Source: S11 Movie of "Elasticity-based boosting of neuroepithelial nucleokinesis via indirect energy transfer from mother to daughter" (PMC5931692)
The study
The authors use live imaging of cultured mouse cerebral walls, mechanical experiments and simulations to ask how progenitor cells' nuclei and cell bodies move between the apical and basal surfaces of the wall. Progenitors are long, thin cells; the apical process is the part that reaches the apical surface.

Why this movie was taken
It is a drug test on an apical process in cultured E13 mouse cerebral wall, seen in horizontal section (en face) 5 µm from the apical surface. Left panel: before treatment. Right panel: 90 min after treatment with 20 µM blebbistatin, a myosin II inhibitor. Both are greyscale fluorescence; the marker is not stated for this movie (probably a membrane-targeted fluorescent protein in sparsely labelled cells). Whether both panels show the same process is not stated. Images were taken every 1 min; the printed clock runs from 0 to 9 min, shared by both panels. The file has 50 frames, more than this interval implies, for reasons not stated. Scale bar 5 µm.

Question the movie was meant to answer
How do the shape and movement of an apical process at this depth compare before and after blebbistatin?

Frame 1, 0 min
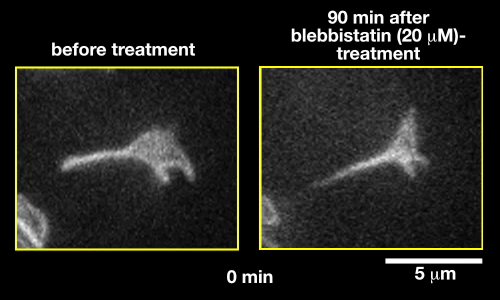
Progenitor cells in the E13 cerebral wall stretch from the apical to the basal surface, and their nuclei travel along that length with the cell cycle. This optical section cuts across the cells 5 µm above the apical surface, so each labelled profile is a slice of one cell, surrounded by unlabelled neighbours that appear dark. At this depth, apical processes are packed among one another and among cell bodies arriving for division or leaving after it. They also send out thin sideways sheets: in chick neuroepithelium such subapical protrusions are lamellipodia-like and depend on actin and WAVE1 (PMC8995095). A process's outline should therefore reflect actin-driven sheets, its own actomyosin cortex and pressure from its neighbours. Blebbistatin blocks myosin II's force-generating cycle, so the comparison asks how much of the shape and motion depends on contractility.

Before treatment, the process has a core about 2 µm across, a slender arm about 4 µm long and two short prongs, each probably a sheet cut edge-on. After 90 min in the drug, the process still has a tapering arm of about the same length and short branches, but a narrower core of about 1.6 µm, so branching persists with myosin II inhibited. A similar ring-like profile near both processes hints at the same field, without proving it is the same cell. A single time point cannot show movement, and the slimmer core could reflect lost tension, changed crowding or a different cell.

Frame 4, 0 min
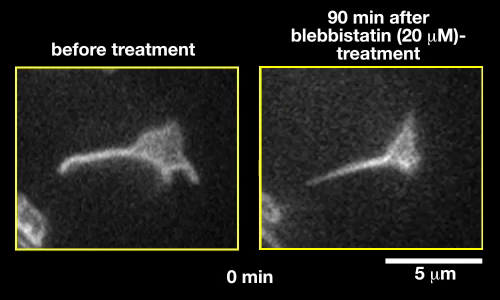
Both apical processes are remodelling, so their outlines are actively changing contours and not fixed cross-sections. Before treatment, the core goes from rounded to angular, its far upper edge pushing out by up to about 1 µm. The tip of the long extension bends while its length stays nearly the same. This would fit a cortex that bulges and tightens locally while its extension stays lodged between neighbours, though shifting neighbours could also mould it.

In blebbistatin, the two short branches draw into the core and the notch between them closes, leaving a compact triangle, while the long extension persists and becomes straighter. Small protrusions can therefore still be lost under the drug, probably through actin turnover, residual myosin activity or pressure from neighbours. Branches moving out of the optical section could look the same. The clock still reads 0 min, so I cannot give rates, and no clear difference in motility is established yet.

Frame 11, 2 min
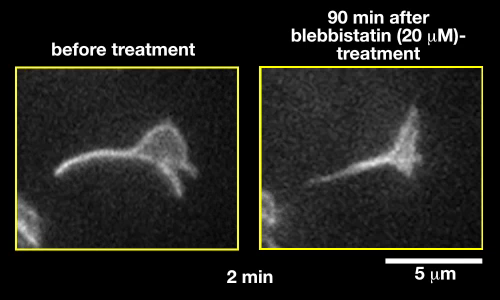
Before treatment, the apical process rounds up its core while redistributing its side protrusions. The core goes from angular to a smooth dome. The inner prong lengthens by about 1 µm, mostly during clock minute 1, as the outer one shortens slightly. That pace, and the thinness of the prong, fit an actin-driven sheet growing between neighbours, though a sheet tilting into the section would look similar. The long arm keeps nearly the same length but relaxes from a hooked tip into a smooth arc, and its inner edge now runs on into the prong as one concave curve. A convex core could mean a cortex under tension, or simply an edge that has no sheet growing from it at this moment.

In blebbistatin, the core instead narrows and its sides become concave, its upper branch lengthens by roughly 0.3 µm, and short spurs reappear, so the earlier compact triangle was transient. Small protrusions therefore still come and go. The core does not round up, but it was slimmer and more angular from the start, so this does not yet point to lost cortical tension.

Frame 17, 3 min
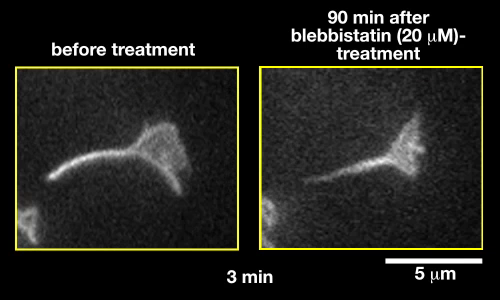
Before treatment, the apical process trades one side protrusion for a broader core while lengthening its arm. The gap between the two prongs fills as the outer one merges into the core, leaving the inner prong intact. The smooth dome becomes flatter and more angular, so the rounding was brief. The arm gains about 0.5 µm, mostly after the clock reaches 3 min, probably by actin-driven growth or pulling by its surroundings. The neighbouring profile shrinks and becomes angular late in the interval, so local packing may also be shifting.

In blebbistatin, the process also swaps protrusions: the spur near the base of its outer side fades during minute 2, and a brighter, knob-ended spur stands about 0.8 µm nearer the upper branch moments later. It may be a new protrusion or the old one sliding along the edge. The upper branch shortens by 0.3–0.4 µm and the core widens into a triangle, while the arm hardly changes. Short protrusions thus keep turning over despite the drug, on the same time scale as before treatment. Tilting through the section could mimic some of these changes.

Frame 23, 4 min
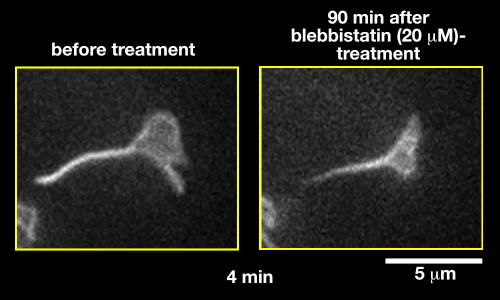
Before treatment, the apical process keeps extending its long arm while reshaping its core, so the two regions change semi-independently. The arm's tip advances about 0.6 µm, mostly once the clock reaches 4 min, and bends into a shallow S while its junction with the core barely moves. The tip stays bright as it advances, so this is probably real, actin-driven growth threading between neighbours, though more of a tilted sheet could be entering the section. The core peaks, then rounds into a narrower dome about 0.5 µm higher. The cleft between the prongs reopens, so their earlier merging was reversible. Renewed doming fits intermittent cortical tension, but the neighbouring profile also opens from a triangle to a ring, so shifting packing remains possible.

In blebbistatin, the core slims, its outer spur disappears and the upper branch thins. The arm's dim tip flickers in and out of visibility, but at the start of minute 4 it reaches about 0.2–0.3 µm beyond its earlier position. Arm growth therefore appears to continue with myosin II inhibited, though more slowly and faintly over this interval. No doming appears, but this core has been slim and angular throughout.

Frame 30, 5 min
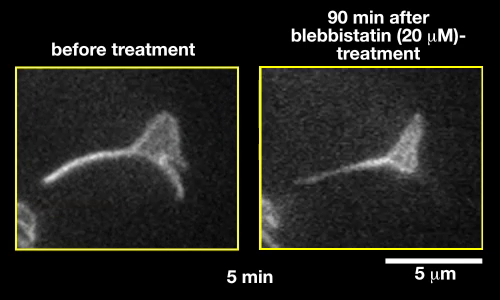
Before treatment, the apical process takes back over half of the arm length it had just gained, but not the growth of the minutes before, so it probes with partial retreats on top of a net extension. The tip withdraws about 0.4 µm, mostly at once, and the shallow S relaxes into a smooth arc, as if slack were being taken up. Meanwhile the core's dome narrows to a blunt triangle, while the inner prong lengthens by roughly 0.3 µm and curves. The outer spur sharpens early, then shrinks. Cortical contraction could pull in the arm and core while actin growth drives the prong, but neighbours squeezing the core, or tilting, would also fit.

In blebbistatin, the core stays a slim triangle, but the process briefly sends out a new protrusion. A very faint strand about 2 µm long appears from the core's lower corner as minute 5 begins, then is nearly gone before the minute ends, while the tip of the upper branch dims and recovers. This looks like a thin sheet growing and withdrawing, or sweeping through the section. The arm's dim tip also gains a further 0.2–0.3 µm. Both events suggest that sheets can still extend, and probably retract, without full myosin II activity.

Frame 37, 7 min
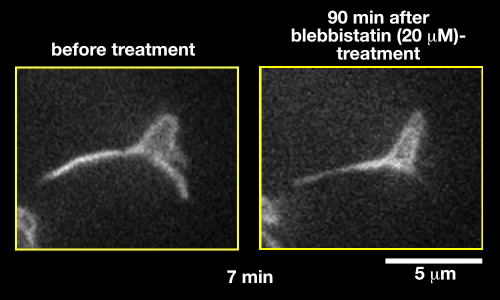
Before treatment, the apical process goes through another brief rounding of its core, then slims. The pointed core becomes a smooth dome around clock 6 min, then narrows by about 0.3 µm into a blunt, slightly pinched triangle by 7 min. Doming has now recurred several times, which fits repeated tightening and relaxation of the cortex, although intermittent squeezing by neighbours could do the same. The inner prong thickens and swings outward by about 0.3 µm as the outer spur fades, so membrane may be shifting between protrusions. The arm holds its length while its tip dims and tapers, perhaps by thinning or tilting out of the section.

In blebbistatin, the core also narrows, mostly near 7 min, becoming a finger-like branch with a concave outer side and a small spur at its base. It does not dome, though a process this slim may have little room to. The arm's faint tip keeps its earlier position, so the gain I reported has not reversed.

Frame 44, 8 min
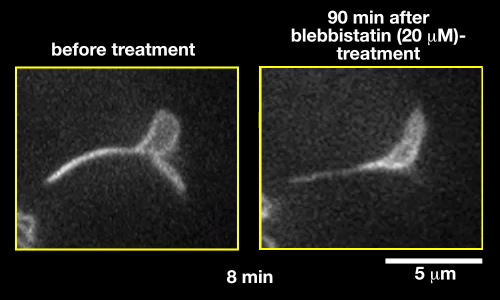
Before treatment, the apical process gathers its core into a compact oval lobe about 1.7 µm across, its clearest rounding so far. The core stays triangular through most of clock minute 7. As minute 8 begins, the last of the outer prong is gone, the broad outer base draws in and the side becomes convex. A cleft then separates the lobe from the inner prong as the top rises about 0.2 µm. Cortical tension narrowing the base would explain this sequence, but so would loss of the sheet itself: in chick neuroepithelium, endfeet that lose their lateral protrusions become round-ended (PMC8995095). Neighbours pinching the base, or tilting, could also contribute. The prong straightens, and the arm loses its dim, tapered end, shortening by about 0.2 µm while arching more.

In blebbistatin, the core loses its basal spur and bends into a pointed horn, its tip advancing roughly 0.3 µm. Its outer side turns convex while the inner side stays concave, so local bulging remains possible, but no rounded lobe forms. The arm's tip creeps about 0.2 µm farther while the stretch next to the core dims by about a third, so the arm is probably thinning or tilting there as its outer part holds. Extension and reshaping therefore continue with myosin II inhibited.

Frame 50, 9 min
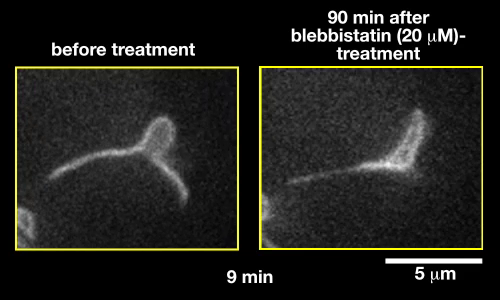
Before treatment, the apical process keeps its rounded lobe but shrinks it while lengthening the inner prong, as if contents or membrane were moving from core to protrusion. The lobe's top drops about 0.3 µm. The prong gains roughly 0.5 µm, its tip bending and fading early in minute 9, then brightening as a thin, curved end. A faint outer spur also returns at the lobe's base for part of the minute and fades again. Actin growth at the prong would fit, but a thin sheet tilting into the section could also explain the faint tip. The arm flattens and its tip withdraws slightly.

In blebbistatin, the horn first stretches about 0.2 µm farther, then withdraws about 0.3 µm to become a blunt, straight-sided finger meeting the arm at a sharper corner. The arm's tip holds while the stretch next to the core dims further. So a protrusion can still both advance and retreat within a minute under the drug. Over the nine minutes, the outlines of the two processes shift by nearly the same average amount, about 0.08 µm per minute before treatment and 0.07 µm after. Repeated doming and a curved arm are seen only before treatment, but that process was broader from the start, so one process per condition cannot assign them to myosin II.

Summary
Neural progenitors span the E13 cerebral wall, and their apical processes pack between one another and between cell bodies near the apical surface. At 5 µm depth they bear thin sideways sheets. Similar ones in chick are lamellipodia-like and need actin and WAVE1 (PMC8995095). The arms and prongs here are probably such sheets cut edge-on.

Before treatment, the core rounds into a dome by 2 min and the arm is longest at 4 min, about 5.7 µm compared with about 4.2 µm at the start. The arm then withdraws by roughly 0.4–0.7 µm, keeping a net gain. The core becomes triangular by 7 min and a rounded lobe, about 1.7 µm wide, at 8–9 min, while one prong disappears and the other lengthens.

In blebbistatin, spurs appear and vanish, a faint strand about 2 µm long comes and goes around 5 min, and the core changes from a triangle at 4 min to a slim finger at 7–9 min. Its dim arm creeps outward by about 1.1 µm, mostly after 3 min, while the stretch next to the core fades. Actin-driven protrusion could explain the sheets in both, with cortical contraction or neighbours shaping the core.

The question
The movie answers partly. Both processes keep a small core with thin extensions, and both remodel within a minute. Their outlines shift by nearly the same average amount, about 0.08 µm per minute before and 0.07 µm after blebbistatin. Full myosin II activity is therefore probably not required for these protrusions or their turnover. The untreated process is broader, domes repeatedly, and has a curved arm that partly retreats (2, 4 and 8 min). The treated one is slimmer and more angular, with a straighter, fainter arm (4, 7 and 9 min). Those differences exist from the first frame, so they may reflect crowding as much as the drug.

One process per condition, uncertain identity, no vehicle control and no readout of myosin inhibition prevent a firm conclusion. Blue excitation, if used, degrades blebbistatin, and its solubility limit near 10 µM may lower the working dose (PMC4886532).

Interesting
1. From about 1 min to the end, the inner edge of the untreated arm and prong follows one arc that fits a circle about 7.5 µm across, even as the tips move. The process may be wrapping a rounded, unlabelled cell body; in all-membrane views from this study, processes at this depth curve around rounded cells. The treated arm bows by only about 0.1 µm, so that neighbour may have gone by 90 min. I am confident of the arc, but less so of its cause. Labelling all membranes and chromosomes would test it.

2. The untreated lobe rounds just as its outer prong vanishes. In chick, blocking WAVE1 function removes the sheets and leaves round-ended endfeet (PMC8995095), so rounding may mark a gap in protrusion and not a contraction. This is a guess; imaging F-actin and myosin II together during rounding would separate the two.

3. The untreated core loses about 15% of its area after 6 min, whereas the treated core changes shape with almost no loss. Cytoplasm may be moving along the apicobasal axis before treatment, or the cell may be tilting. Fast volumetric imaging with a cytoplasmic label, repeated with photostable para-nitroblebbistatin and then with Arp2/3 blocked, would show which parts need contraction and which need actin growth.

